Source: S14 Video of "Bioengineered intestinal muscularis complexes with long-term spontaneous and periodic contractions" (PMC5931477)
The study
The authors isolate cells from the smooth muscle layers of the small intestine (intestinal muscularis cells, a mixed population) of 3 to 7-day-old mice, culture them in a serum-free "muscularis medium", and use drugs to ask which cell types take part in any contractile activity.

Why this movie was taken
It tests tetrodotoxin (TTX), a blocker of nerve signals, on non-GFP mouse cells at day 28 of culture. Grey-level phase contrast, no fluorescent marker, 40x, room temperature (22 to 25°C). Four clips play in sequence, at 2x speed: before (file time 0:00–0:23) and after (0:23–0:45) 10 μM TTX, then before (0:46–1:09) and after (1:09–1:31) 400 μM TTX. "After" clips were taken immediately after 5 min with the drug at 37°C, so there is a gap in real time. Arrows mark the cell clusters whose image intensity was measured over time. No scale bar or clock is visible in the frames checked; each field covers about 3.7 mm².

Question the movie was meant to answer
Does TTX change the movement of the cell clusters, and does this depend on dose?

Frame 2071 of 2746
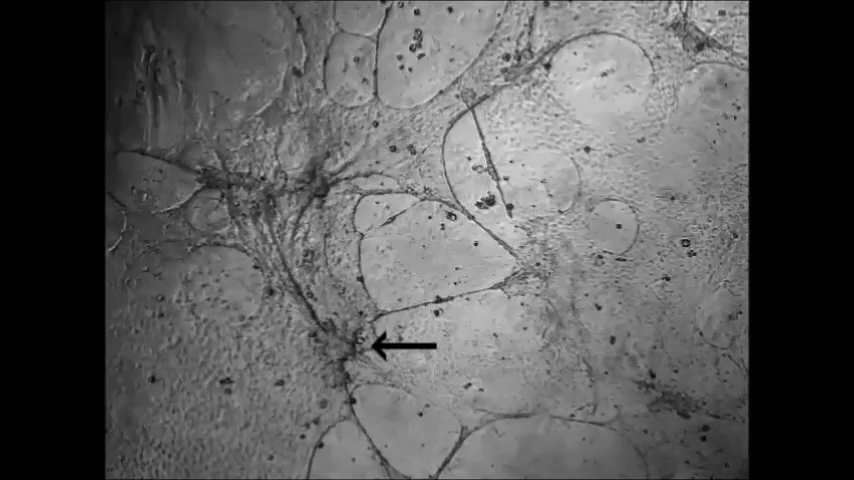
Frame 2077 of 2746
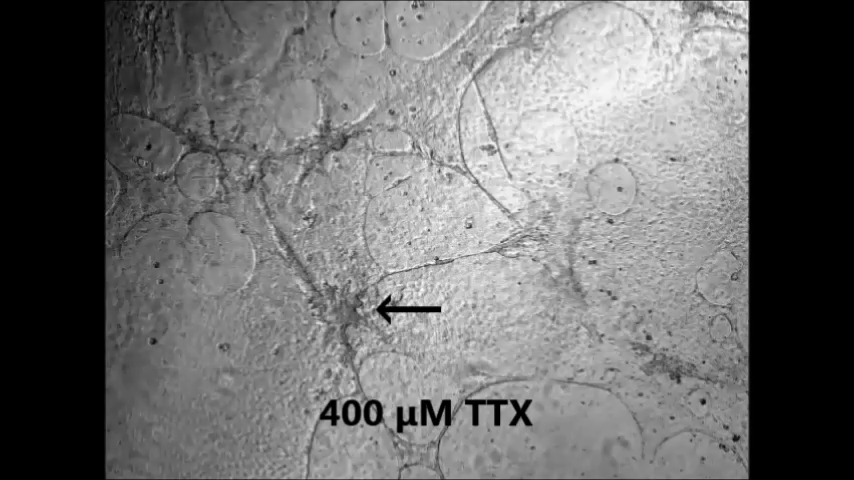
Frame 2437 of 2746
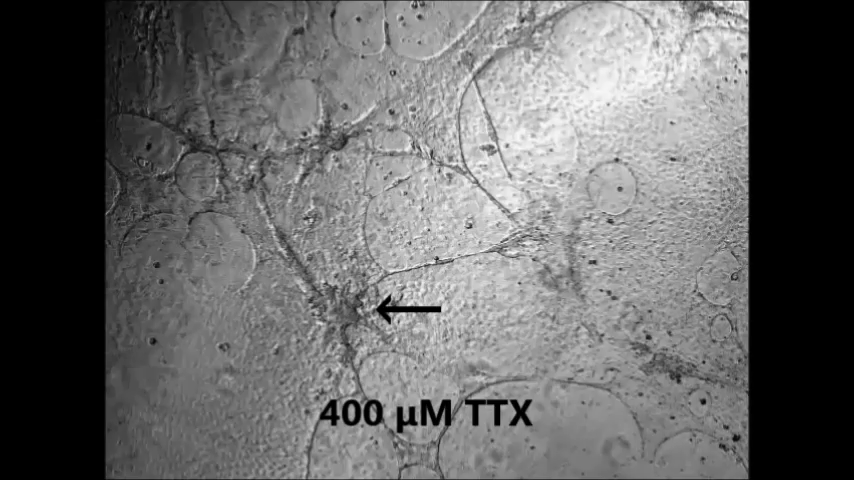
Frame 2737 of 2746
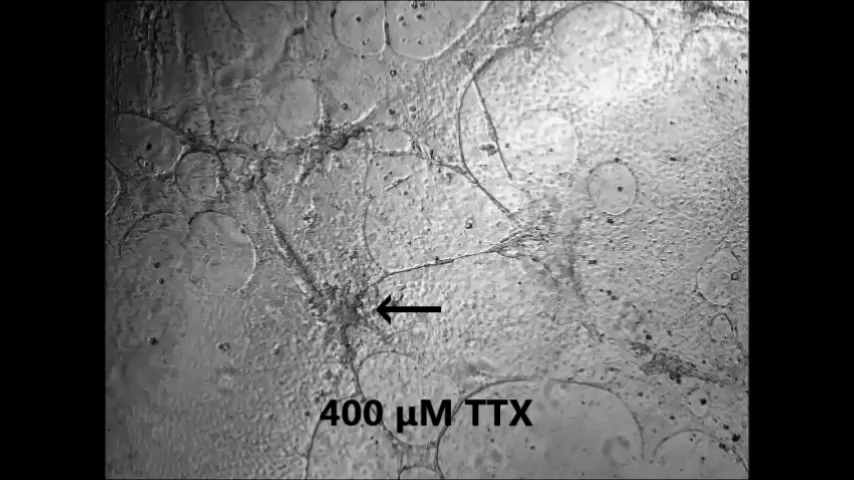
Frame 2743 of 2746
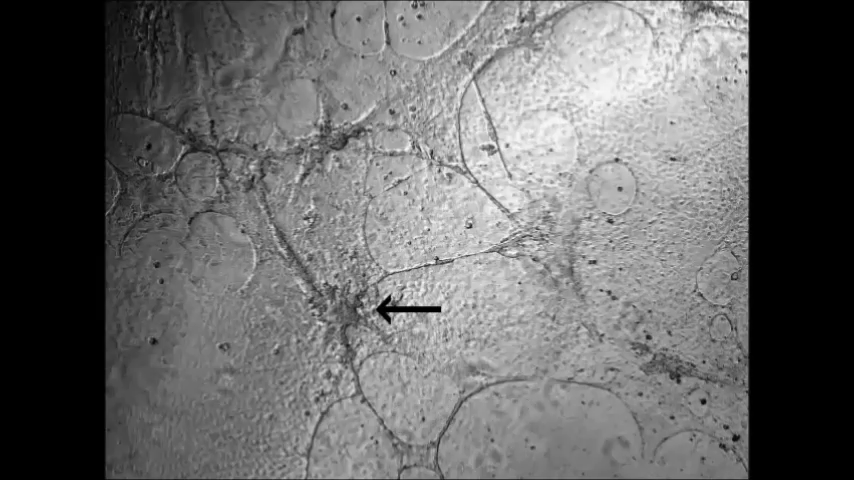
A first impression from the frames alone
Residual twitches in 400 μM TTX may be a slow latent rhythm with missed beats, not random activity. The notes place five rim-cord twitches at about 10, 14, 28, 33 and 39 s of real time after this clip starts. The gaps are about 4, 14, 5 and 6 s. The 14 s gap is close to three times the short gaps, as if two beats of a slow rhythm (about 5 s) failed. The summary gives about 4.2 s for intact strips in 400 μM, which is similar. The spacing is seen. The latent-rhythm reading is inference from five coarsely timed events. If it holds, the high dose slows and uncouples a surviving ICC or muscle oscillator instead of abolishing pacing.

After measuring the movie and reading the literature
Local twitches survive a dose said to stop movement
In one gut-muscle culture where a high dose of the nerve blocker tetrodotoxin was reported to end contractions, at least three patches away from the measured spot still twitched, but five twitches on one strand are too few to show a hidden slow clock with missed beats.

The decisive tests for a hidden clock, minutes of recording and calcium imaging of pacemaker cells, cannot be run on this file, and the timing that can be tested does not show one. The twitches themselves are real.

The paper reports that 400 µM tetrodotoxin ends contraction in these cultures, and its trace of the arrowed cluster is flat. In that clip a kymograph across the upper-right rim cord shows all five claimed twitches: smooth bends of 0.4-1.7 pixels with half-rises at 8.4, 13.8, 26.5, 31.9 and 37.7 s of real time. Three neighbouring structures stay within about 0.2 pixel, so neither stage nor focus moved. Compression refreshes recur every 4 real seconds, but the cord rises and falls between them; onsets may be off by a few tenths of a second.

Before the drug, four of five sites beat at 2.6 s and the fifth at 2.5 s. Afterwards the rim, a bottom strand (three twitches) and a lower-right patch (one) still move, while the arrowed knot does not. The first three rim twitches have no partner at the bottom strand, but two of its three twitches start within 1 s of a rim twitch. Some coordination may remain, so loss of coupling is not shown.

Measured gaps are 5.3, 12.75, 5.4 and 5.8 s. The pause is 2.3 short gaps (95% 2.0-2.6), not three. The best slow grid is 5.9 s with one missed beat, and random times fit as well 5-8% of the time. The original 2.6 s beat, followed only sometimes, fits about equally (p about 0.04-0.06 at 2.60-2.66 s, 0.33 at 2.54 s). The three similar short gaps (chance 1-3.5%, post hoc) hint at short-range regularity, which recovery time could give.

Both other culture clips opened with a flat plotted cluster also show residual twitching. In niflumic acid, several points on the right contract together three times, and a nearby cord twitches about every 4 s with a 12 s pause. That cord fits a missed-beat grid, but it was chosen afterwards, overlaps its neighbour's contractions and sits on a multiple of the compression interval. The DMPP clip is low resolution. Fresh strips stay rhythmic at 400 µM and become irregular at 1 mM.

The best account is that contractile patches persist after the regular beat stops; the driving cell and the cause are untested. Separate domains and dropped waves in weakly coupled gut pacemakers are already described (PMC4740389). What remains is a modest correction: 'terminated' holds for the arrowed cluster, not for the whole field of this clip.

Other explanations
1. Slow clock of about 5 s with missed beats (first reader): about 13%. For: similar short gaps on the rim and bottom strand. Against: the pause is 2.31 short gaps, not 3; the fit with two missed beats leaves 0.80 s rms. The best grid is 5.9 s with ONE missed beat, 0.39 s rms; R=0.95, p=0.05-0.08 against random or refractory times. Simulated true clocks give R of about 0.97 (5th percentile 0.91), so the test cannot exclude a clock.
2. The original 2.6 s clock survives and the cord follows some beats (about 2, 5, 2, 2): about 13%. For: a 2.64 s fit leaves 0.31 s rms; p=0.06 at 2.60 s and 0.04 at 2.66 s; bottom gaps are 2.0-2.1 beats. Against: p=0.33 at 2.54 s; a short grid fits easily; no movement is seen on skipped beats; in S10 the ratio is 1.65 (4.0 s against 2.43 s).
3. Change during recording (cooling from 37°C, drug distribution): about 8%. For: the bottom strand and lower right start only after 31 s. Against: water after incubation at 37°C keeps a regular beat (S2 Fig).
4. Stage, focus or compression artefact: about 1%.

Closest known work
Nearest opened: PMC4740389 (passages). Mouse intestine: weaker coupling between pacemaker cells gives frequency steps, dropped waves and more separate domains, mimicking carbenoxolone. Same: local domains and missed waves as a known kind. Differs: a model of whole gut with waves continuing; no TTX, no nearly silent culture. Left as new: only that off-arrow patches still twitch in these clips described as stopped.
PMC5931477 (opened): source; same clip, reported as ended contractions.
PMC7817771 (opened, passages): whole mouse intestine; TTX removes nerve-dependent clustering and leaves myogenic contractions running. Here the regular beat stops, which suggests an off-target effect of a very high dose (inference).
PMC11914552 (opened, passages): muscularis-cell co-cultures with irregular, slower calcium activity after muscle Piezo1 loss; genetic cause, no high-dose TTX.
PMC6131399 (opened with TTX and synchrony words, no match): rhythmic engineered gut muscle.
PMC11363105 (abstract only): TTX-resistant calcium activity in enteric neurons; different cells.

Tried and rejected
Whole-frame difference peaks every 4 real s: compression refreshes, not beats. Count of active blocks falling to zero at 18-24 s: circular, because the baseline was taken from that pause; not used. Slow NMF components over the upper field: drifting patches partly stepped by compression, not read as contraction. FFT 'after' period of 8.2 s at 10 µM: one box, unreliable, not used. General 2:1 skipping rule: fails in S10. Three-missed-period reading on the rim: pause ratio 2.31. Fully independent patches: weakened by two of three near-coincident bottom and rim twitches and by joint events in S10.

